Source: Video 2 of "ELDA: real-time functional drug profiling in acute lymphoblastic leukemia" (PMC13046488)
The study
The authors develop ELDA, a drug-screening assay in which human acute lymphoblastic leukemia (ALL) cells, expanded in mice as patient-derived xenografts, are co-cultured with immortalised human bone marrow stromal cells (T-MSCs) in a type 1 collagen matrix in 384-well plates. Wells are filmed without dyes and software scores viability from cell membrane movement.

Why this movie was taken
It is an example of one assay well. The patient sample, and whether a drug or only vehicle was added, are not stated. Single panel, grey transmitted light (bright-field/phase contrast), 5x objective. ALL cells are non-adherent and lens-like, with bright cytoplasm and a dark ring outline; T-MSCs differ in size and shape. Red is a software overlay, not a stain: it marks pixels with motion or small membrane changes across a six-image (3 h) window, and is meant to mark live ALL cells. The assay takes one image every 30 min for up to 96 h; the movie has 190 frames, with no printed clock or scale bar.

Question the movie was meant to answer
Does the red-marked, moving ALL cell population change over the recording, and if so, how and when?

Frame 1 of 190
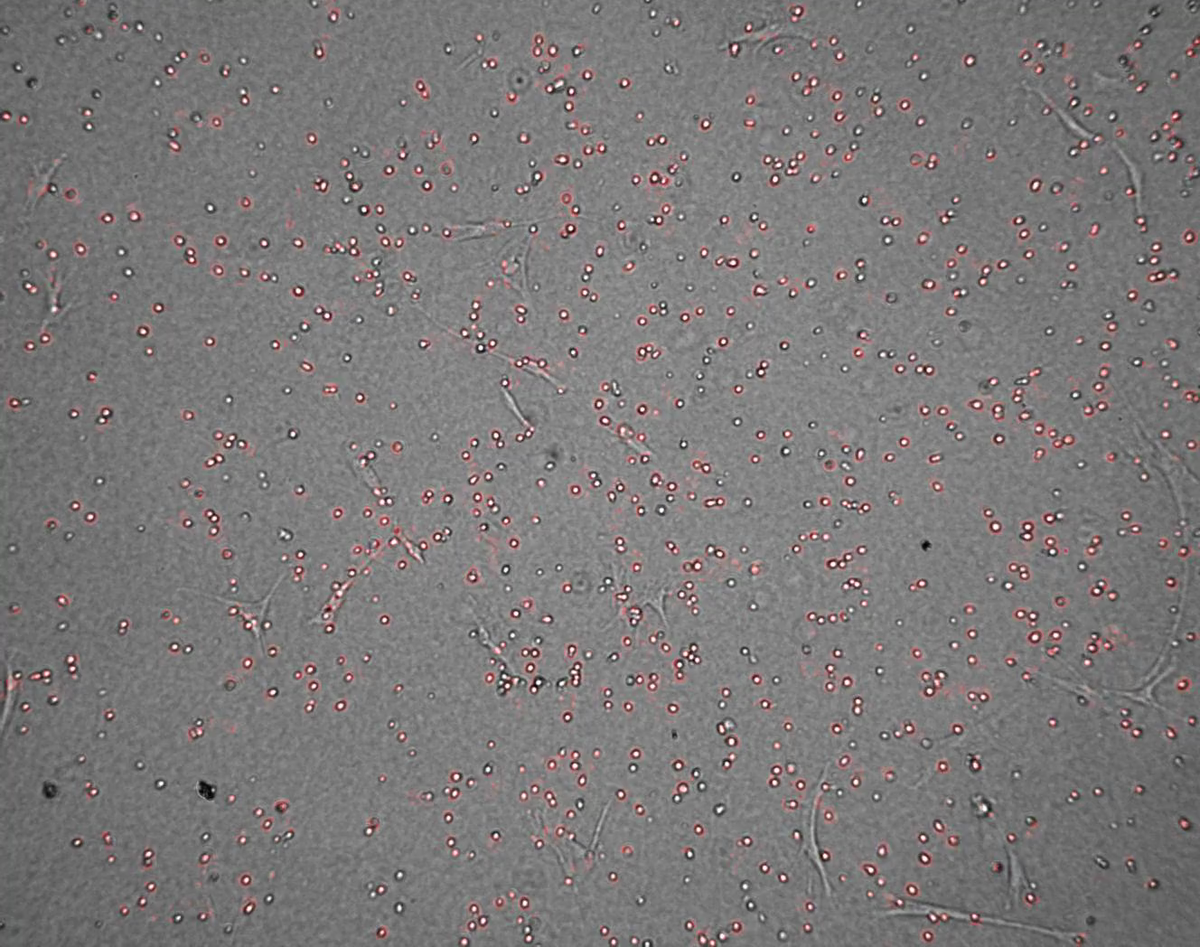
This well rebuilds a small part of the leukemic bone marrow: non-adherent human ALL lymphoblasts share a collagen matrix with elongated and branched T-MSC stromal cells. In marrow, stroma supports lymphoblasts through adhesion and soluble signals such as CXCL12 and IL-7, and in other work patient-derived ALL cells died within a week alone but mostly survived on stromal cells (PMC12325993). A living lymphoblast spends ATP to keep its cortical actomyosin remodelling, so its membrane ruffles and shifts even when the cell stays in place; a dead cell loses this activity. The motion overlay reads that difference without dye, and the recording asks whether the active population holds, grows or collapses. Whether drug was added is not stated.

At the start, the population is largely active. Roughly a thousand round, bright-centred bodies are dispersed through the matrix, and about 70% carry a motion-marked rim. The unmarked minority, many of them smaller or darker, are probably dead or dying after thawing or plating, although a quiet living cell would look the same. The T-MSCs are sparse but well spread, with some lymphoblasts lying along their bodies and processes, which suggests adhesion but could be chance overlap. Parts of some T-MSCs are marked too, so the overlay is not purely a lymphoblast signal.

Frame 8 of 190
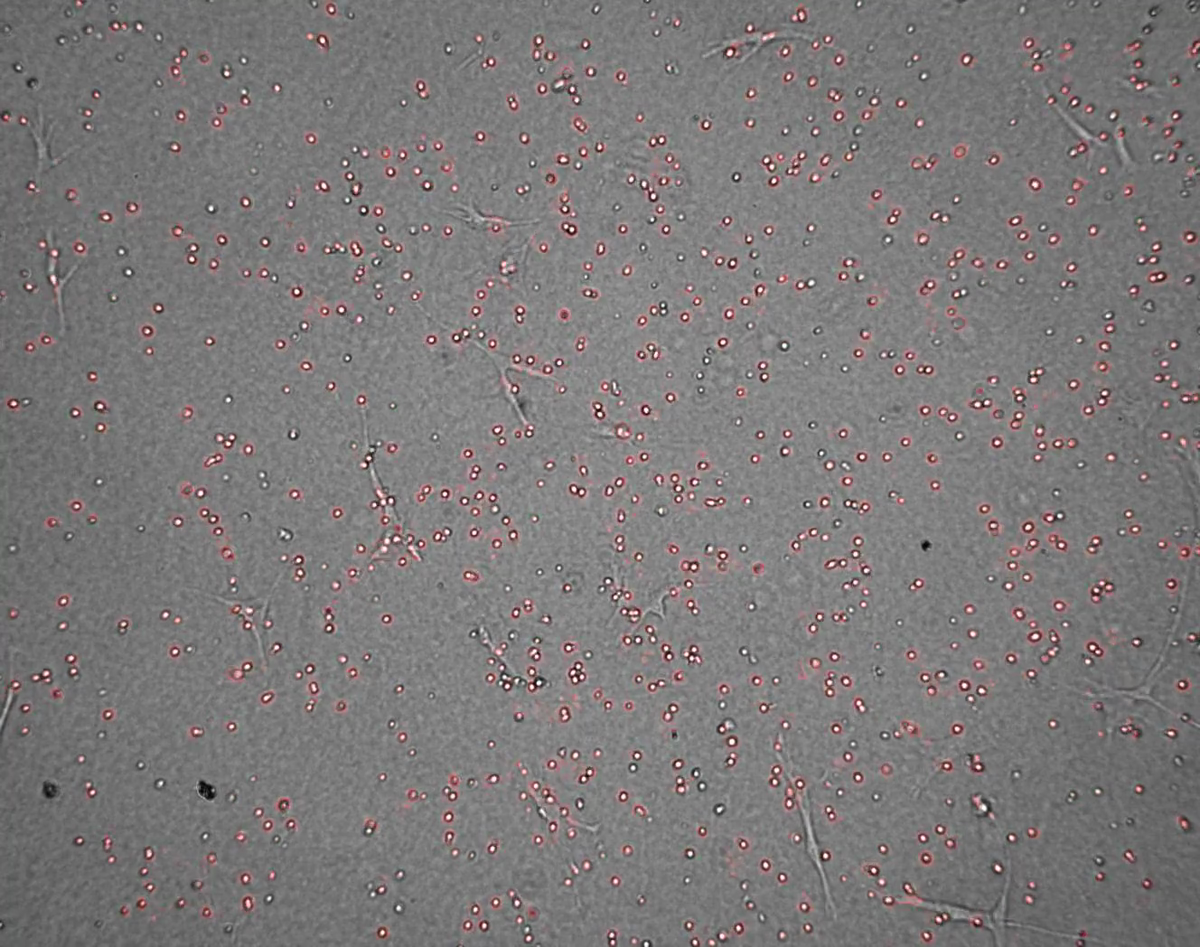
The lymphoblast population holds steady over these roughly 3.5 hours (at one image per 30 min): most cells keep a motion-marked rim, and neither a loss nor an expansion stands out. Many marked cells shift only a short distance or stay where they were, so much of their signal probably comes from cortical remodelling rather than migration. Many unmarked cells keep the same positions beside active neighbours, which strengthens the reading that they are dead or dormant.

The stroma changes more. One T-MSC near the centre extends a process early on to meet the elongated cell beside it. To the lower left of this pair, another lengthens a thin process away from its body, while the stromal cell below it draws in its trailing end and converges on it. T-MSCs probably do this by actin-driven protrusion and actomyosin contraction, pulling on collagen through integrins. Lymphoblasts remain along several of these bodies, so adhesion is plausible but still unproven.

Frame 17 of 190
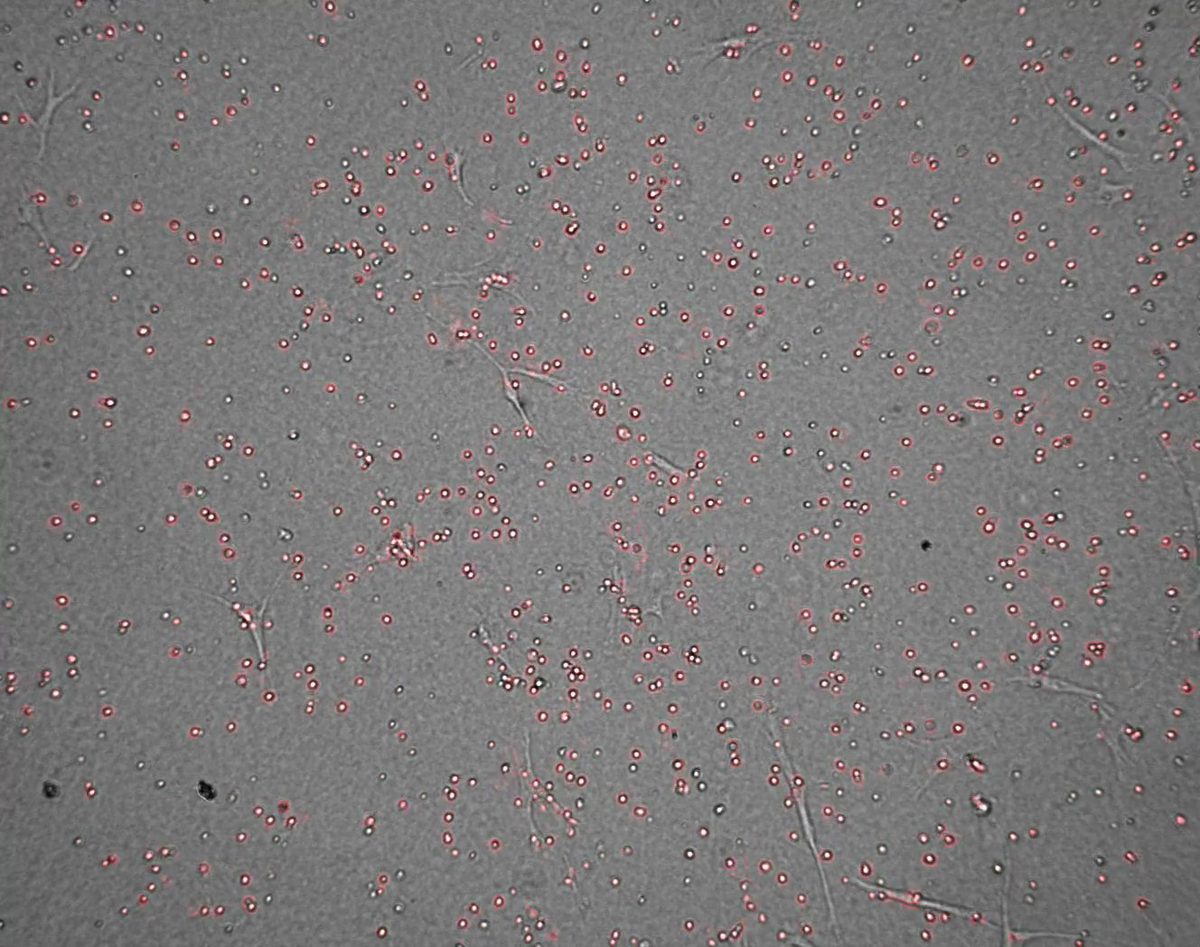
The lymphoblasts remain largely active over these roughly 4.5 hours: most still carry a motion-marked rim, and about as many cells gain a mark as lose one, so any thinning is too slight to call a trend. Marked and unmarked cells still sit side by side, so there is no sign yet of a well-wide collapse, as a fast-acting drug might cause.

The T-MSCs keep remodelling. Left of centre, the cell that had sent a thin process upward now withdraws it over about two hours and contracts onto the neighbour that had converged on it, forming a compact knot studded with bright, marked spots that are probably lymphoblasts, though contracted stroma can look similar. A few lymphoblasts that lay along the withdrawn process stay in place, so those contacts were weak or chance overlap, with the collagen probably holding the cells. Above the central pair, one T-MSC swings from a roughly horizontal to a steep orientation as it migrates and begins to give up its old tail, and a compact cell beneath it re-extends thin processes, probably through actin-driven protrusion and renewed matrix adhesion. Stromal movement therefore contributes to the marking, including where it jostles lymphoblasts.

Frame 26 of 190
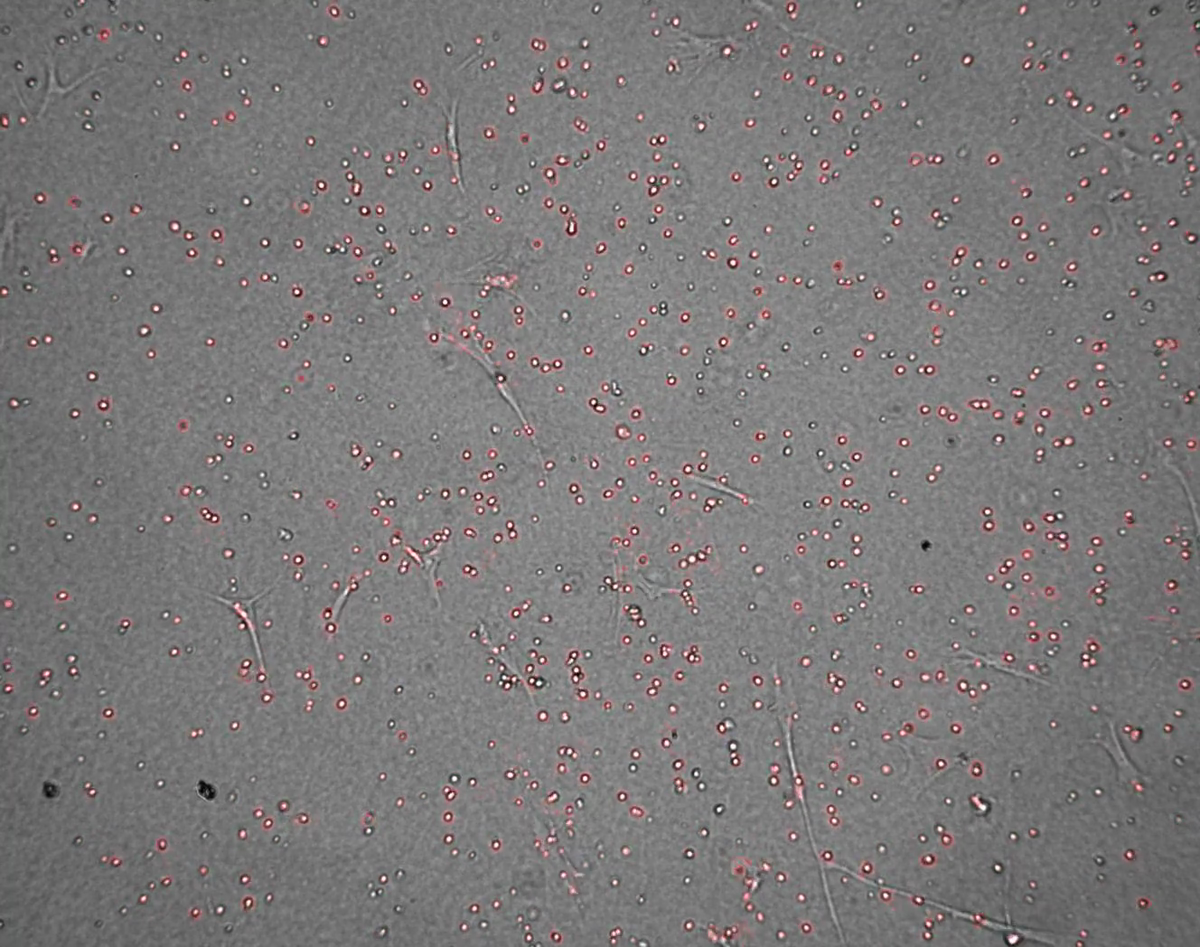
The lymphoblast population begins to lose activity by about 12.5 hours, although about two thirds still carry a motion-marked rim. Over this interval more than twice as many tracked cells lose their mark as gain one, and the loss is spread across the well rather than confined to one site. This is the first net fall, and it is too small to tell death from quiescence.

The stroma keeps reorganising. The compact knot left of centre was a passing encounter between T-MSCs. A spindle-shaped cell separates from its lower-left side, and late in the interval the remaining cell re-spreads into a branched form. Dying cells would not do this, so the compaction was probably reversible actomyosin contraction. Few lymphoblasts remain on the opened cell, so some of the knot's bright spots were probably contracted stromal body.

In the central pair, the side-lying cell loses its outward arm within about two hours and aligns along its neighbour's upper process, probably through contact guidance by the neighbour or collagen it has aligned. Another spindle to the right migrates away along its long axis. Nearby lymphoblasts mostly keep their places, so this movement barely stirs them.

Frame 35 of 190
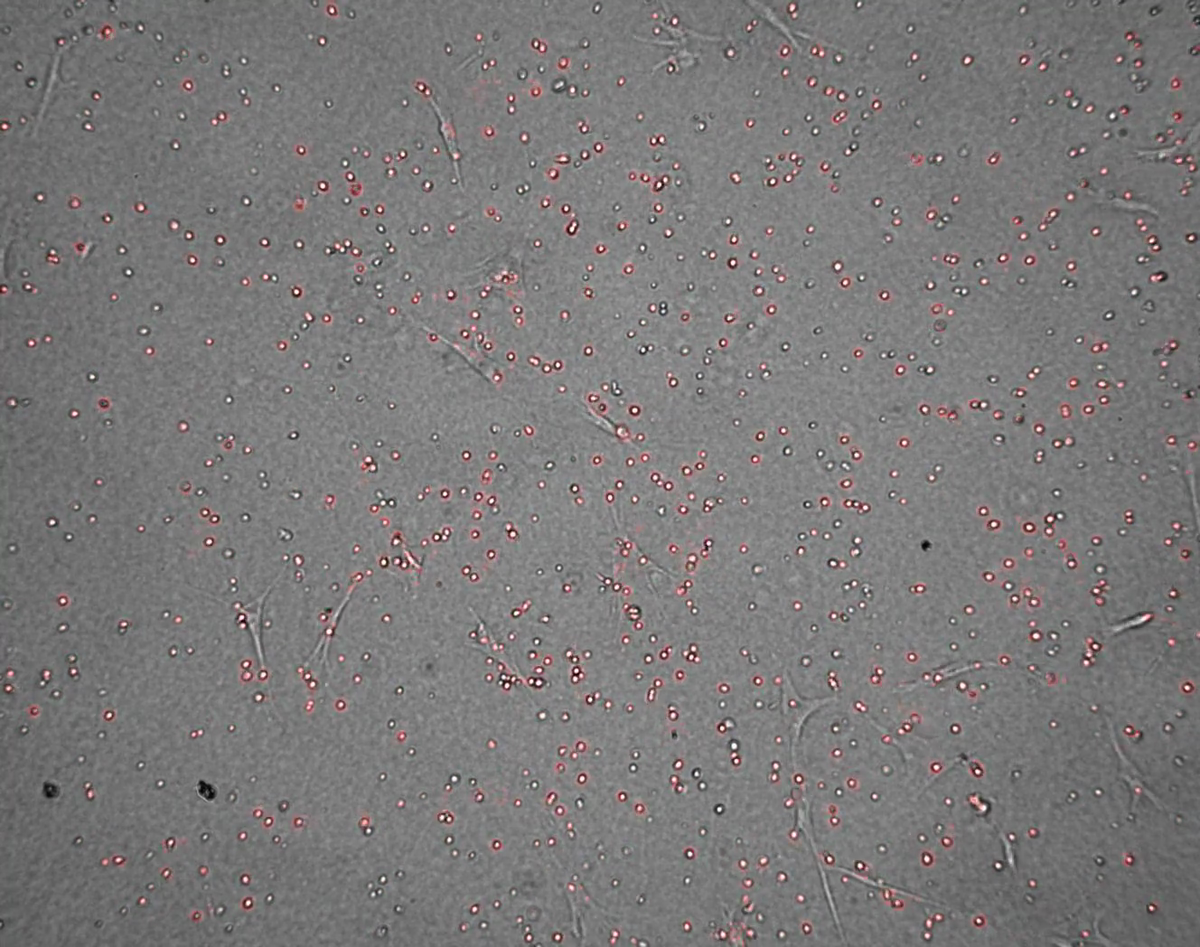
The lymphoblasts are now clearly losing activity across the well, and fewer than six in ten bright-centred cells still carry a motion-marked rim at about 17 hours. More than three cells fall silent for each one that regains a mark. The fall is seen in every part of the well, steepest at the mid-left and mid-right and small in the lower centre. Most silent cells stay in place, so this could be early death or a quiet cortex: cells regaining their marking would favour quiescence, while persistent silence would favour death.

The T-MSCs keep crawling and reshaping through the collagen, so the stroma looks healthy while the lymphoblasts decline. The spindle right of the central pair glides steadily back toward it along its long axis; if it is the cell that earlier moved away, it has reversed polarity. The pair's long lower process stays extended for about three hours, then shortens within roughly an hour. This sudden release suggests that rear adhesions gave way under actomyosin tension. Toward the lower right, a spindle-shaped cell leaves the end of a long stromal strand and travels up into the matrix, while another T-MSC spreads its upper end into a fork, probably exploring with competing actin-driven protrusions.

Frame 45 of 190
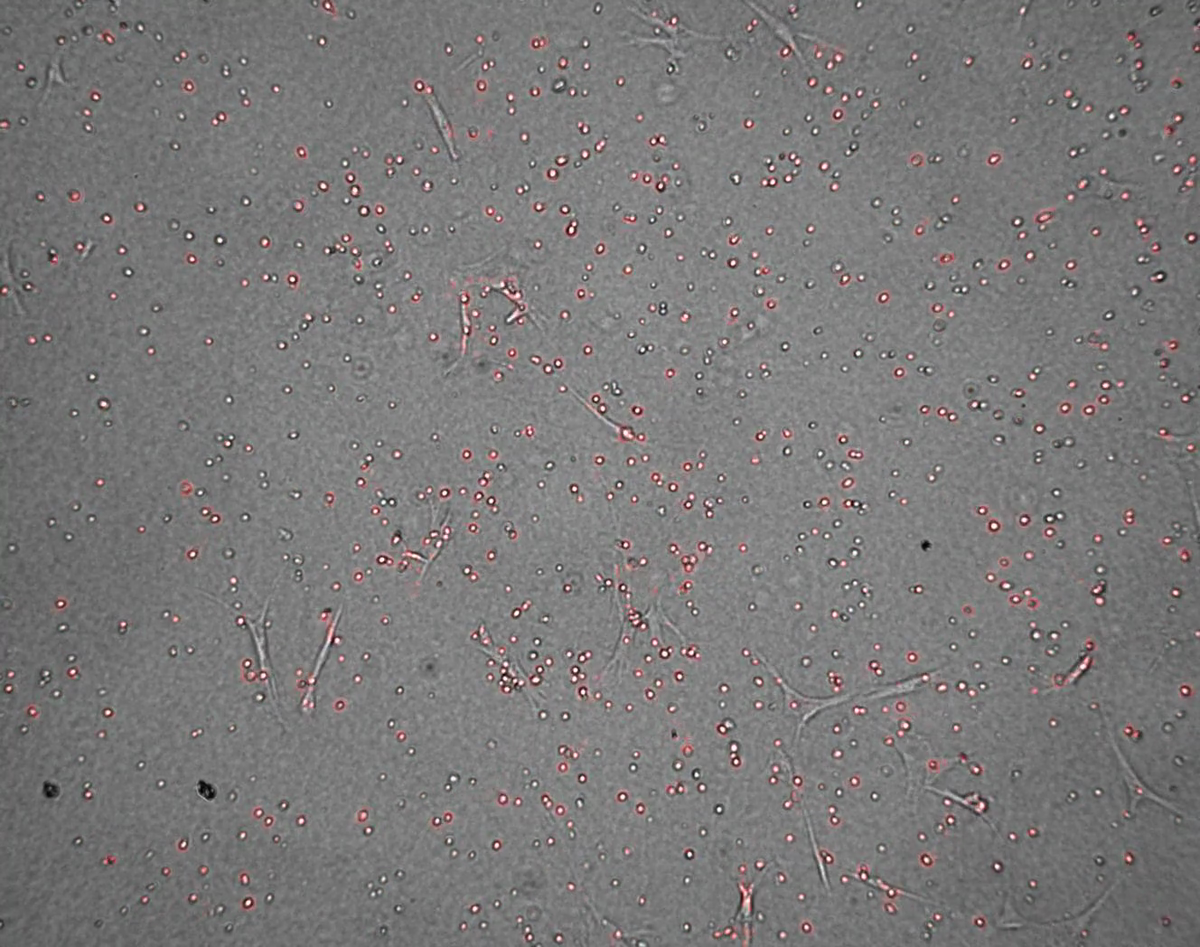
A stromal cell divides here. The long spindle of the central pair brightens about an hour into this interval, then loses its processes and rounds into a compact, highly refractile body by about 18.5 hours. Half an hour later the body is two-lobed, and by 19.5 to 20.5 hours two cells are spreading from the site in different directions. In most animal cells, actomyosin contractility drives rounding to make room for the spindle (PMC7539203); the quick rounding, cleavage into two bodies and re-spreading fit mitosis, even without a DNA label. One daughter stays as a marked spindle on the left, while the other crawls up and right until it meets a T-MSC already there, so their outlines merge. Toward the lower right, a Y-shaped T-MSC and a spindle-shaped one meet and align end to end, so the stroma remains vigorous.

Lymphoblasts mostly keep their positions, but fewer now carry a marked rim, especially on the left, where several newly silent cells remain intact. This patchy decline points to gradual loss of cortical activity; death and quiescence remain unresolved. A dividing, migrating stroma argues against toxicity to every cell in the well.

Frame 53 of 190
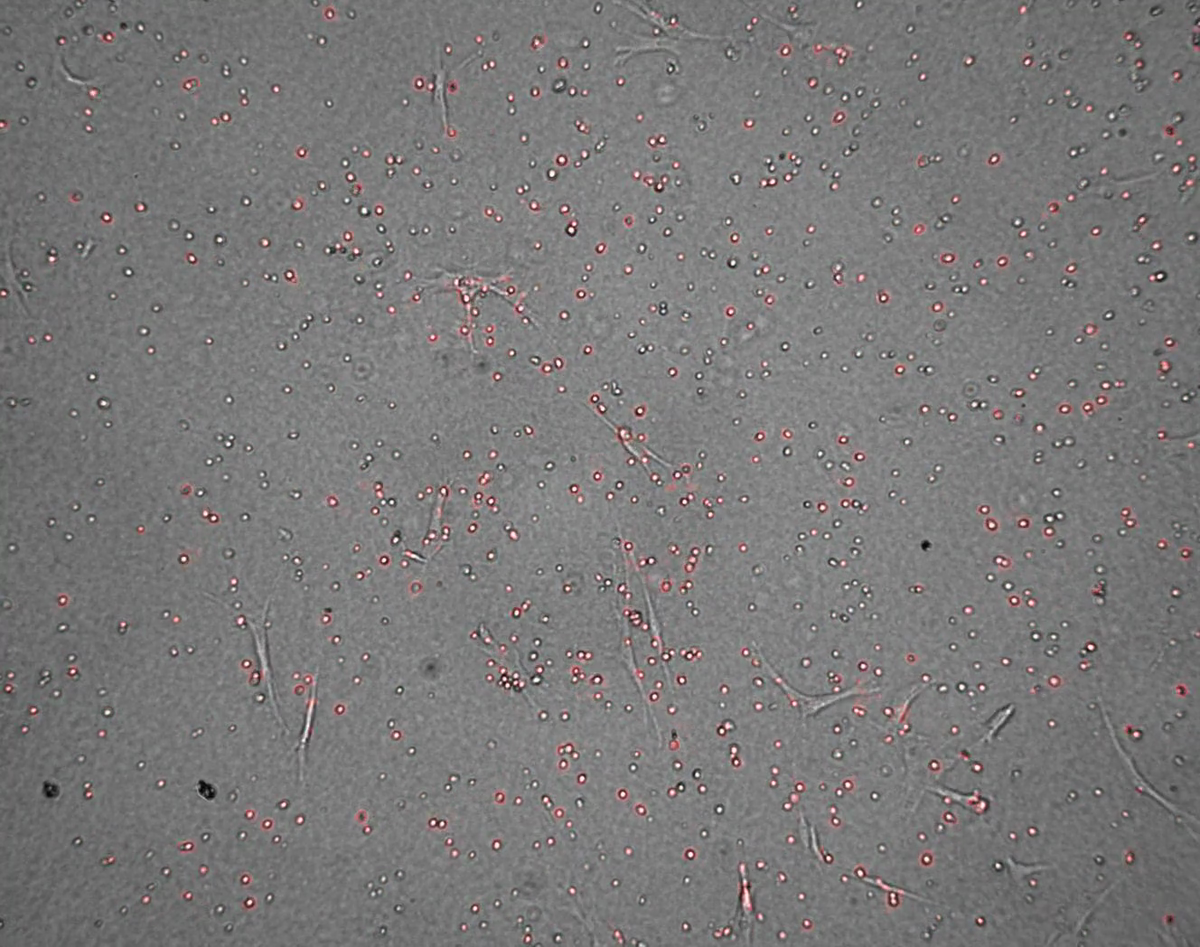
The lymphoblasts keep losing cortical activity by about 26 hours, when just under half carry a motion-marked rim. Three cells fall silent for each that regains a mark, and the loss is broad: strongest across the left, the upper part and the mid-right, while the lower centre barely changes. Lymphoblasts mostly stay put and the silent ones remain intact. Loss beside vigorous stroma favours selective lymphoblast decline, by drug or by inadequate support, though quiescence remains possible.

The left daughter of the recent division behaves as a viable, motile cell. It draws up its lower end and spreads thin processes sideways from its top, where it overlaps the other elongated cell, which may be its sister or the T-MSC that the sister joined. In a second pair, below the centre, both cells trade branched forms for long, nearly parallel spindles over about two to three hours, suggesting guidance by each other or by aligned collagen. The spindle between these two groups pushes a forked front down and right, probably by competing actin protrusions.

Toward the lower right, the end-to-end alignment proves temporary: the spindle-shaped partner detaches and turns steeply away, while another T-MSC to its right glides down and left.

